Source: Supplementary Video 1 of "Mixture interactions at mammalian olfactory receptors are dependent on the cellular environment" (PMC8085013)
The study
The authors use a viral vector (rAAV2/5) given into the nose to make olfactory sensory neurons of rats and mice produce a chosen mouse odorant receptor, Olfr73, and compare its responses to odorants with those of the same receptor in cultured HEK293 cells.

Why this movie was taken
It is the source recording for a figure on a single rat neuron. The vector encodes untagged Olfr73 and the calcium sensor GCaMP3 (greyscale, brighter when calcium rises). Freshly dissected olfactory epithelium is viewed from its apical surface, so the neuron appears as a dendritic knob with cilia; much larger sustentacular (non-sensory) cells are also in the field. Eugenol (1 mM), an odorant previously reported as an Olfr73 agonist, was applied in pulses of increasing duration, the shortest 1 s. Wide-field fluorescence, acquired at 2 frames per second. Pulse times are not marked; no scale bar or clock is visible in the frames seen.

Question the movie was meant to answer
Does GCaMP3 fluorescence in the neuron change during the recording, and if so where, when and for how long?

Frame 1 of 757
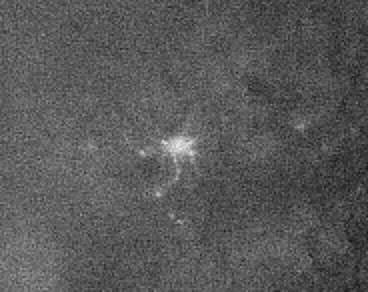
An olfactory sensory neuron reaches the epithelial surface with a single dendrite that ends in a knob, and the knob sends out cilia where odorant receptors meet the outside world. Here the compact bright body is most likely that knob seen end-on, with a thin curved cilium trailing from it. The separate bright spots nearby could be cilium segments passing through the focal plane, swellings along cilia, or parts of other cells.

In olfactory neurons generally, a bound receptor activates Golf and adenylyl cyclase III, and the resulting cAMP opens cyclic nucleotide-gated channels. Calcium enters the cilia and opens chloride channels that deepen the depolarisation; calmodulin feedback and calcium extrusion then end the response. The vector should give this neuron Olfr73 alongside GCaMP3, so eugenol pulses test whether the introduced receptor can drive this native cascade, and whether longer exposure prolongs the calcium rise.

For now the neuron is probably at rest: GCaMP3 is dim but sufficient to outline the knob and one cilium above the tissue haze. A single frame cannot separate resting calcium from sensor abundance, so this serves only as a provisional baseline. No sustentacular cell stands out clearly; the diffuse glow may include them, out of focus.

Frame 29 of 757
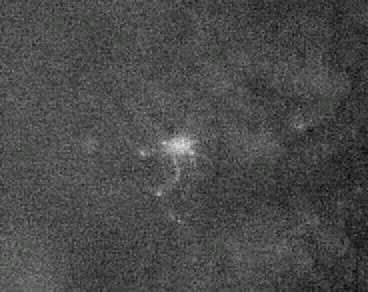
Sustentacular cells beside the neuron go through calcium transients, while the neuron itself stays at its baseline. A broad patch below and to one side of the knob brightens between about 2.5 and 4.5 s, at 2 frames per second. By about 7 s it is fading, and two more patches have lit up, one next to the knob and one farther out. All are nearly back to baseline by 14 s. Their size and soft edges fit sustentacular cells that also took up the vector, probably part of the haze noted earlier.

In sustentacular cells generally, ATP acting on P2Y receptors, or spontaneous activity, releases calcium from the endoplasmic reticulum through IP3. The staggered onsets could reflect a signal passing between cells through ATP or gap junctions, or independent firing. A eugenol effect cannot be excluded without pulse times.

The knob and cilium show no sustained brightening, so there is no sign yet of Olfr73-driven calcium entry.

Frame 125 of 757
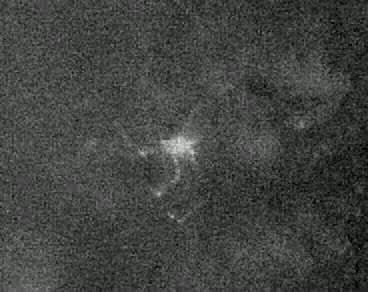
The neuron stays close to its resting calcium level from about 14 to 62 s, while neighbouring sustentacular cells fire again. The knob shows no clear rise and fall, so a eugenol response is still not evident. By 62 s, though, more cilia can be traced: one runs beyond the spot beside the knob, another leaves the knob's opposite side, and the far spot extends into a bent thread. This supports the earlier idea that these spots are parts of cilia. A small calcium rise could reveal them, but so could slight movement into focus or a sharper image, and one moment cannot decide.

The broad patches beside and beyond the knob fade by about 22 s. The farther one then fires a brief transient from about 24 to 32 s and brightens again from 53 s; the one beside the knob starts at about 56 s, peaks near 58 s and is already fading by 62 s. Their recurrence without a matching knob response fits separate sustentacular calcium signalling, probably store release, although its trigger remains unknown.

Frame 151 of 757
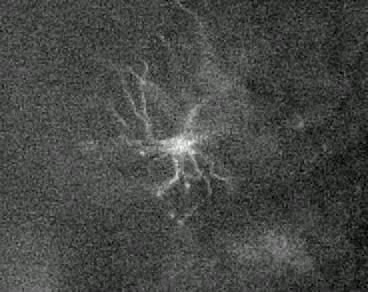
The neuron now responds: calcium rises throughout its cilia from about 73 s, the first clear GCaMP3 signal from the neuron in this recording. Before that it shows only the knob and the few threads already traced, so the faint extra cilia at 62 s were not the start of a response. By 75 s long cilia stand out on nearly every side of the knob. Nearby spots keep their positions and sharpness, which argues against refocusing, and cilia could not grow this far in 2 s.

The knob has begun to brighten too, but only by about 15%, while the cilia go from mostly invisible to obvious. This cilia-first pattern fits calcium entering through cyclic nucleotide-gated channels, which in olfactory neurons are concentrated in the ciliary membrane, and then reaching the knob. A eugenol pulse acting on Olfr73 is the likely trigger, but the pulse is unmarked and a native receptor could contribute.

A distant sustentacular patch starts to brighten at 74 to 75 s, just after the cilia, so a stimulus shared by both cell types, or coincidence, remains possible.

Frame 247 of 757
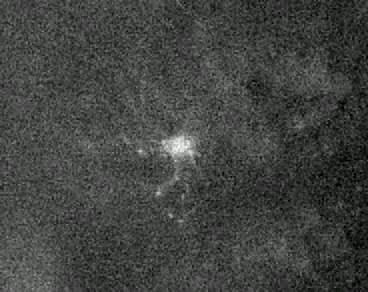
The neuron completes its first response and recovers. Calcium in its cilia peaks near 76 s and is about half recovered by 85 s. The knob lags: it keeps brightening until 80 to 82 s, to about 30% above rest, and is close to rest again by about 95 s. Calcium therefore reaches the knob in this response too, by inward diffusion or through voltage-gated channels there. One group of cilia remains traceable to about 107 s and is almost lost by 123 s. That group becomes clearer between 95 and 107 s while cilia on the other side keep dimming, so movement through focus probably adds to its apparent persistence. Recovery probably combines odorant washout, cAMP breakdown, calmodulin closing the channels and calcium extrusion, including through the exchanger NCKX4.

The distant sustentacular patch stays bright until about 89 s, when two others light up. The one beside the knob fades by 98 s and the farther one by about 103 s; the farther one fires again near 118 s, with no neuronal response. Two other soft patches, one on the opposite side of the knob and one at the edge of the field, brighten slightly and fade in step with the knob, so a stimulus-linked signal is possible in those two.

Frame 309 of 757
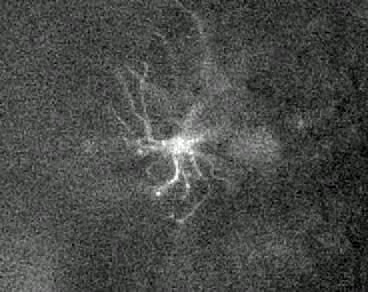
The neuron responds a second time: calcium rises again throughout its cilia from about 153 s, some 80 s after the first onset. From 123 to 149 s it stays near rest, with the knob, the familiar thread and a few faint, fluctuating cilia. By 154 s cilia stand out all round the knob, and one can be followed far out into the field. The resting spots keep their positions and now join up along continuous cilia, which supports reading them as ciliary segments or swellings and makes refocusing unlikely.

A second abrupt rise after a quiet interval fits another eugenol pulse, and shows that the transduction cascade had recovered enough from the first response to open its channels again. Cyclic nucleotide-gated entry remains the likely source. The knob is just beginning to brighten at 154 s, again behind the cilia.

The sustentacular patch beside the knob starts to rise at about 149 to 150 s, before the cilia, and is already past its peak by 154 s. A farther one fires from about 137 to 151 s while the neuron is quiet. This timing fits independent activity better than a shared stimulus.

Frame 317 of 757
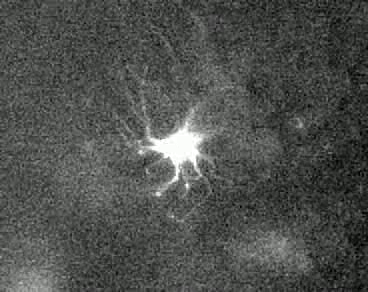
The second response now floods the knob: GCaMP3 fluorescence there rises steeply within 1.5 s of the cilia standing out at 154 s, and the bright region broadens further by 158 s, taking in the ciliary bases. In the first response the knob rose by only about 30%, so this one probably reflects stronger activation, perhaps by a longer eugenol pulse. The knob has not necessarily swollen, because image saturation and glow from the dendrite beneath can widen it.

The cilia-then-knob order fits calcium diffusing inward from the cilia, or depolarisation opening voltage-gated calcium channels in the knob and dendrite; these frames cannot separate the two. Meanwhile some distal cilia already dim, so calcium there is probably being extruded or its entry is slowing, while the knob continues to load.

The sustentacular patch beside the knob fades as the knob brightens, and a distant one starts at about 157 s. Two soft patches behave differently: one on the other side of the knob and one at the edge of the field climb together with the knob, as they did weakly in the first response. They could be supporting cells driven by the stimulus or by neuronal ATP, or out-of-focus parts of responding neurons.

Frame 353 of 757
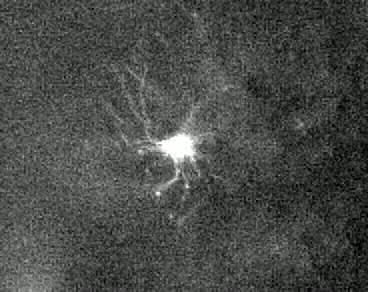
The neuron holds calcium high in its knob and proximal cilia for more than 10 s, then begins to recover. The saturated region is widest near 160 s and shrinks slowly to about 170 s, then faster, and by 175 s the signal around the knob has lost about half of its rise, some 22 s after onset. The ciliary bases separate into individual cilia again. In the first response this took about 13 s. Slow recovery could reflect lingering odorant or cAMP, the large load in the knob, and GCaMP3's own slow decay.

Several distal cilia remain traceable at 176 s, more clearly than at 161 to 164 s, so the dimming I noted earlier was not a steady loss of calcium. Ciliary movement through focus could explain the change, as could uneven clearance.

Two sustentacular cells fire out of step with the neuron and each other: the distant one peaks near 159 s and is gone by 170 s, and a farther one peaks near 166 s and is gone by 172 s, which fits brief store release. The two soft patches that rose with the knob instead stay raised to about 172 s or decline slowly with it, which strengthens their link to the response.

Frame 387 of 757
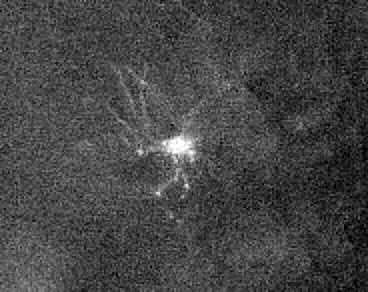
The neuron keeps recovering from its second response, and the knob's calcium now falls steadily with no renewed rise. The bright region shrinks from 176 s onward, and by 193 s the knob is no longer uniformly saturated, so its decline can be read more directly. The ciliary bases dim too, and the cilium bending away from the knob breaks into fainter segments and spots.

Several distal cilia remain traceable at 193 s, almost 40 s after onset, whereas most had dimmed within about 16 s in the first response. Slower recovery fits a larger calcium load, probably from a longer eugenol pulse, with extrusion through NCKX4 and calcium pumps working against it. Lingering odorant or cAMP could also keep some channels open. The cilia shift slightly between moments, probably carried passively by the bath, so small changes in their visibility say little about calcium.

Among the sustentacular cells, the far patch at the edge of the field weakens by about 187 s, and no strong new transient appears.

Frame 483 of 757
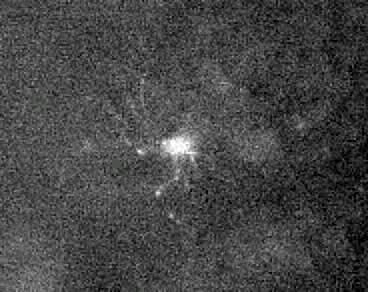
The neuron returns close to rest after its second response, with no new calcium rise in its cilia or knob from 193 to 241 s. The knob reaches a steady level by about 200 s, some 47 s after onset. It looks brighter than before this response, but the recording's contrast is slowly increasing throughout, in still tissue as well; allowing for that, the knob is back at its earlier resting level. The distal cilia fade more slowly and unevenly: several can still be followed at 209 s, and faint ones come and go between 233 and 241 s. Those last traces are little above rest, so movement through focus explains them as well as slowly clearing calcium does.

Sustentacular cells meanwhile fire one after another: a distant patch is bright at 201 s, a different one near 216 s, and the one beside the knob peaks near 230 s, each fading within about 20 s. Firing without a neuronal response strengthens the case for signalling independent of olfactory transduction, probably spontaneous or ATP-driven store release.

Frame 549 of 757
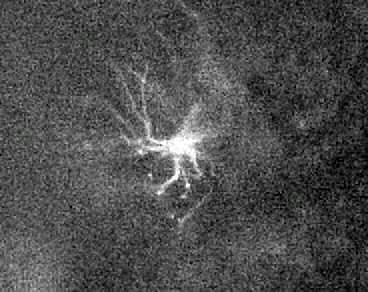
The neuron responds a third time: calcium rises across its whole set of cilia from about 272 to 273 s, some 120 s after the second onset. Before that it sits at rest. The last weak ciliary traces are mostly gone by 257 s, and the few that flicker back at 263 s do not build. The knob stays steady, which favours resting sensor fluorescence over slowly clearing calcium as the source of its remaining signal.

By 274 s long cilia stand out all round the knob, and their proximal segments are especially bright. Another eugenol pulse is the likely trigger, so the cascade has again recovered enough to reopen its channels. The knob has also begun to brighten by 274 s, with its core nearing saturation.

A distant sustentacular patch brightens by 263 s and fades by about 270 s, before the neuron responds, again suggesting independent firing. By contrast, the soft patches at the edge of the field and on one side of the knob start to rise within about 1 s of the cilia, as in the earlier responses.

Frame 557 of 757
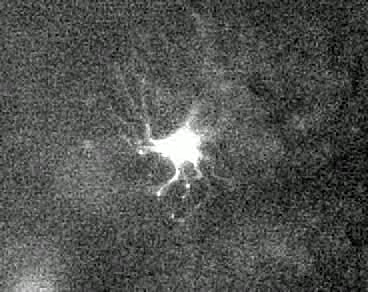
The neuron's third response now floods its knob: calcium there rises steeply between 274 and 275.5 s, after the cilia had already lit up, and by 278 s the bright region has broadened over the ciliary bases. This repeats the cilia-then-knob order of both earlier responses, which makes that sequence more likely a property of the cell than chance. Inward diffusion from the cilia probably contributes, as may voltage-gated calcium channels opened when ciliary current depolarises the knob.

The distal cilia fade over the same 4 s while the knob keeps loading. Calmodulin closing the channels, together with rapid extrusion from such thin processes, could explain this. One cilium beside the knob also changes course, however, so movement out of focus may contribute, as I concluded for the second response.

The soft patch at the field's edge climbs steeply to 278 s, and the one beside the knob rises more gradually. Both have now risen with all three neuronal responses, by more each time, and the edge patch has shown no transient of similar size in between. A link to the stimulus or to the neuron's response is therefore more likely than coincidence, though whether they are sustentacular cells or out-of-focus parts of neurons is unclear.

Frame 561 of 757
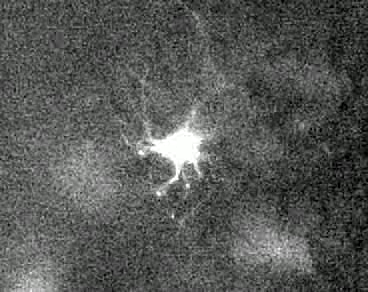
Several patches around the neuron have raised calcium together during its third response. The soft patch at the field's edge is still bright and the one beside the knob is still brightening gradually; both began with the neuron. A third, the distant sustentacular cell, climbs steeply from near baseline between 278 and 280 s. The first two have followed every neuronal response, so a shared trigger is likely for them: eugenol at high concentration, a mechanical effect of the solution change, or ATP released in the tissue. The distant cell also fired about 2 and 4 s after the first two onsets and now about 6 s after the third, but it has fired near 3 and 213 s with no neuronal response. Its link to the stimulus is therefore possible but unproven, and its own rhythm of store release could produce the match.

The neuron holds its calcium load: the knob and ciliary bases remain saturated, so a plateau cannot be told from a slow change. Some distal cilia fade or shift while a far one becomes clearer, so movement through focus as well as calcium clearance may be involved.

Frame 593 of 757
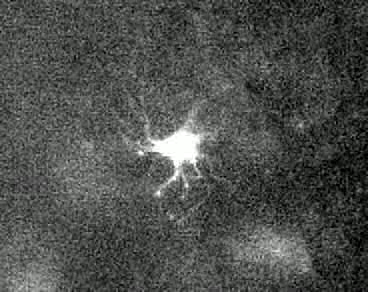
The neuron sustains its third response for at least 20 s: the knob stays saturated from about 275.5 to 296 s, with only slight narrowing around the ciliary bases at the end. The second response had narrowed more at a similar delay, but the recording's contrast has risen since then, so part of that difference is display. Distal cilia remain traceable and vary between moments without a renewed rise, so calcium entry and extrusion are probably close to balance, though saturation could hide a slow decline in the knob.

Another sustentacular cell, on the far side of the knob from the gradually brightening patch, joins in. Its calcium peaks near 282.5 s and is mostly gone by about 293 s. This cell has fired every 20 to 60 s since the start, mostly without a neuronal response, so its joining adds little to the case for a shared trigger. The signals recover at different rates: the patch beside the knob dims by 296 s, as does the one at the edge, while the cell that rose steeply at 280 s dips near 291 s and brightens again by 295 s, probably a second release from its stores.

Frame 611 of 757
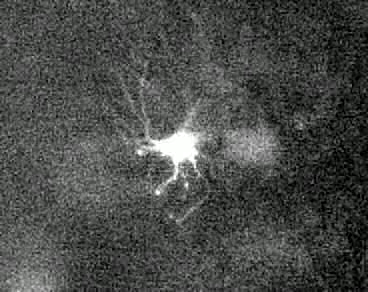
The neuron still holds its third response about 32 s after onset: the knob and nearest cilia stay saturated to 305 s, with only slight further narrowing. At the same delay in the second response the bright region was already shrinking with its bases separated. The signal just around the knob is still higher now than then after allowing for the recording's rising contrast, so this response is probably longer, as a longer eugenol pulse would predict. Two long cilia become easier to follow from about 300 s while a curved one near the knob is lost. Such opposite changes suggest movement through focus more than a fresh calcium rise.

The sustentacular cell beside the knob fires within about 3 s, from near baseline at 302 s to bright at 305 s. It had been quiet since its transient near 230 s and took no part in the group activity around the third onset, so its firing looks self-generated or ATP-driven. The cell that rose steeply at 280 s fades after its second peak near 295 s and is nearly gone by 305 s, consistent with store release followed by reuptake.

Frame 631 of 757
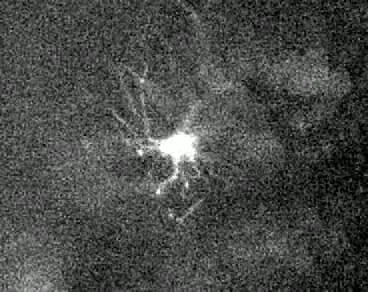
The neuron is slowly clearing its third calcium load, yet its knob is still saturated at 315 s, about 42 s after onset. At a similar delay in the second response the knob's saturation had already broken up. Rising image contrast exaggerates this difference but does not account for it: the signal around the knob falls to half of its peak rise only now, about 43 s after onset, against about 22 s in the second response. That fits a longer eugenol pulse keeping cAMP and channel opening up for longer, though a larger load or slower extrusion would look similar. Recovery shows first at the ciliary bases, which thin and separate, probably because such narrow processes clear calcium faster than the knob. One group of long cilia becomes clearer while those on the opposite side dim slightly, which suggests movement or tilt through focus more than a fresh calcium rise.

Sustentacular cells keep firing in turn. The one beside the knob peaks around 306.5 s and is nearly gone by 315 s, while a farther cell rises between 311.5 and 313.5 s. With no new neuronal onset, ATP spreading between them or independent store release is more likely than a fresh odorant pulse.

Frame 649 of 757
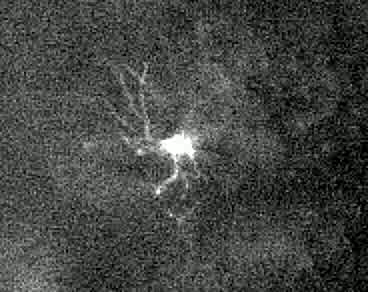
The neuron keeps clearing its third calcium load, and the saturation of its knob core begins to break up by 324 s, about 51 s after onset. In the second response it broke up by about 39 s. Part of the extra delay comes from the recording's rising contrast, which lifts even a resting knob toward saturation, but the signal around the knob also stands further above rest than at the same delay before. This still supports a longer eugenol pulse, with extrusion working against a large load or lingering channel activity. The bright region narrows slowly as the ciliary bases thin, then the bases and resting spots on one side dim together between 322.5 and 324 s. Because the spots dim too, a slight focus change probably adds to true clearance there.

One far ciliary segment is mostly lost between 316.5 and 319.5 s while long cilia on the opposite side stay traceable, which suggests movement or uneven clearance, not a sudden end to calcium entry.

The sustentacular cell that rose near 313 s is nearly at baseline by about 320 s, consistent with brief store release. No strong new sustentacular transient follows.

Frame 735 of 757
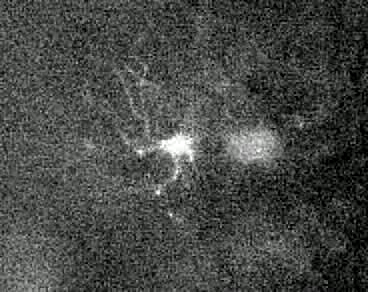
The neuron clears most of its third calcium load and does not respond again. The ciliary bases and nearby resting spot brighten at 331 s without a renewed rise across the cilia, supporting a focus change behind the dimming at 324 s. The bright knob region then narrows until about 355 s and stays level to 367 s. It still looks partly saturated, but allowing for the recording's increased contrast the knob is close to its resting level about 83 s after onset, against about 47 s in the second response. Cilia on one side are also near rest by 367 s, while a few long ones on the other side remain traceable, more than at this delay in the second response. Recovery is therefore slower, consistent with a longer eugenol pulse, though residual cAMP or extrusion weakened by the repeated loads could contribute, and focus may favour the cilia that persist.

Sustentacular cells fire in sequence: a distant cell peaks near 338 s and fades by 352 s, when another is bright and is lost by 360 s; the one beside the knob lights up by 367 s. Without a new neuronal response, independent or ATP-driven store release remains more likely than a shared odorant response.

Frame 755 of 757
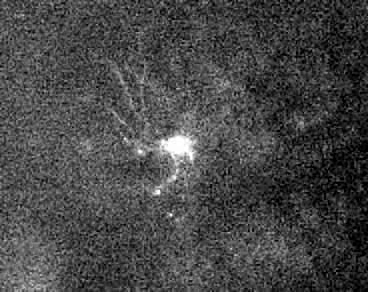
The neuron ends the recording close to rest, with no fourth response by 377 s, about 104 s after the third onset. Several long cilia on one side of the knob remain traceable but shift course from moment to moment, which suggests passive movement through focus more than new calcium entry; some slowly clearing calcium there cannot be excluded. The knob's core looks solidly bright again by 375 to 377 s, and the bending cilium is more continuous. Without a rise across the other cilia, this is probably focus. The bright core is not evidence of a lasting load, because image contrast has grown enough to bring even a resting knob near saturation.

The sustentacular cell beside the knob fades from about 368.5 s and is nearly at baseline by 374 s, as expected for brief store release and reuptake.

Overall, this neuron responded three times, each longer than the last, with the cilia leading and the knob following each time, modestly in the first response and strongly in the other two. That fits lengthening eugenol pulses, but this recording alone cannot assign the responses to Olfr73.

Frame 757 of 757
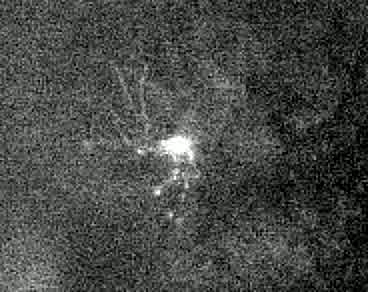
The neuron shows no new calcium response in the last second, but its cilia appear to change position beside a bright knob. The bending cilium breaks into separate segments, a short thread appears beside it, and a diagonal cilium on another side of the knob is nearly lost; the two longest cilia and the resting spots remain. Losses and gains this fast and opposite in direction do not fit calcium being cleared or a new channel opening, which should affect the cilia more uniformly. The cilia were probably carried through the focal plane by bath flow, since olfactory cilia in mammals are generally immotile [PMC10810531]. The video redraws its whole image at this frame, as it does about every 6 s, so the movement may have built up over several seconds. This supports reading the recent changes in the bending cilium as movement or focus.

A few cilia are still visible, so a small residual signal may outlast the recording, about 105 s after the third onset, but the knob itself is close to rest once the raised contrast is allowed for. No sustentacular cell starts a clear new transient.

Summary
An olfactory sensory neuron detects odorants on its cilia. In such neurons generally, a bound receptor raises cAMP, which opens cyclic nucleotide-gated channels and lets calcium in; calmodulin feedback and extrusion then end the response. This neuron stays near rest until about 73 s, then raises calcium three times.

The first rise starts in the cilia at about 73 s; the knob follows modestly, peaking about 30% above rest at 80 to 82 s and nearly recovering by 95 s, while some cilia fade until about 120 s. The second starts at about 153 s in the cilia, floods the knob within a few seconds, and leaves the knob near rest by about 200 s. The third starts at 272 to 273 s, floods the knob by 275.5 s and brings it near rest only by about 355 s, with a few cilia still visible at 378 s. Lengthening eugenol pulses probably explain the growing durations.

Three neighbouring sustentacular cells fire brief calcium transients throughout, mostly out of step with the neuron, probably by releasing stored calcium. Two other soft patches rise with each neuronal response.

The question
Yes: GCaMP3 fluorescence in the neuron changes clearly, in three episodes. The cilia lead each time (frames 151, 309 and 549, against rest in frame 1) and the knob follows, weakly in the first and strongly in the others (frames 317 and 557; still bright in 611). The signal at the knob falls to half of its rise about 13 to 15 s, 22 s and 43 s after onset, and nears rest after roughly 22, 47 and 83 s.

The movie answers where and when clearly, but duration less exactly. Knob saturation hides the later peaks, ciliary movement or focus blurs the endpoints, and image contrast grows through the recording, so a bright knob at the end (frame 757) does not mean calcium is still high. Without pulse times or a control neuron, it cannot show that eugenol or Olfr73 caused the rises.

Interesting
The knob follows the cilia in every response but is flooded only in the second and third, although the cilia light up about as strongly in the first. The knob could simply accumulate more calcium during longer ciliary entry, or voltage-gated channels could amplify stronger depolarisation. I am confident of the order and the difference, but not of the mechanism. Test with faster, unsaturated imaging and blockers of those channels.

Three sustentacular cells fire repeatedly, starting well before the neuron's first response, whereas two soft patches rise with all three responses. The first group probably releases stores spontaneously or after ATP; the second may be supporting cells driven by the stimulus, or out-of-focus parts of responding neurons. I am confident of the timing, unsure of the cell identity. Test with marked eugenol and vehicle pulses, P2Y blockers, store depletion and optical sectioning.

The third response clears more slowly than the second, about twice as slowly at the knob even after allowing for rising contrast. Longer exposure, residual cAMP or extrusion weakened by repeated loads could explain this. I am fairly sure of the difference, not of its cause. Test by repeating equal pulses, randomising pulse order and impairing NCKX4.

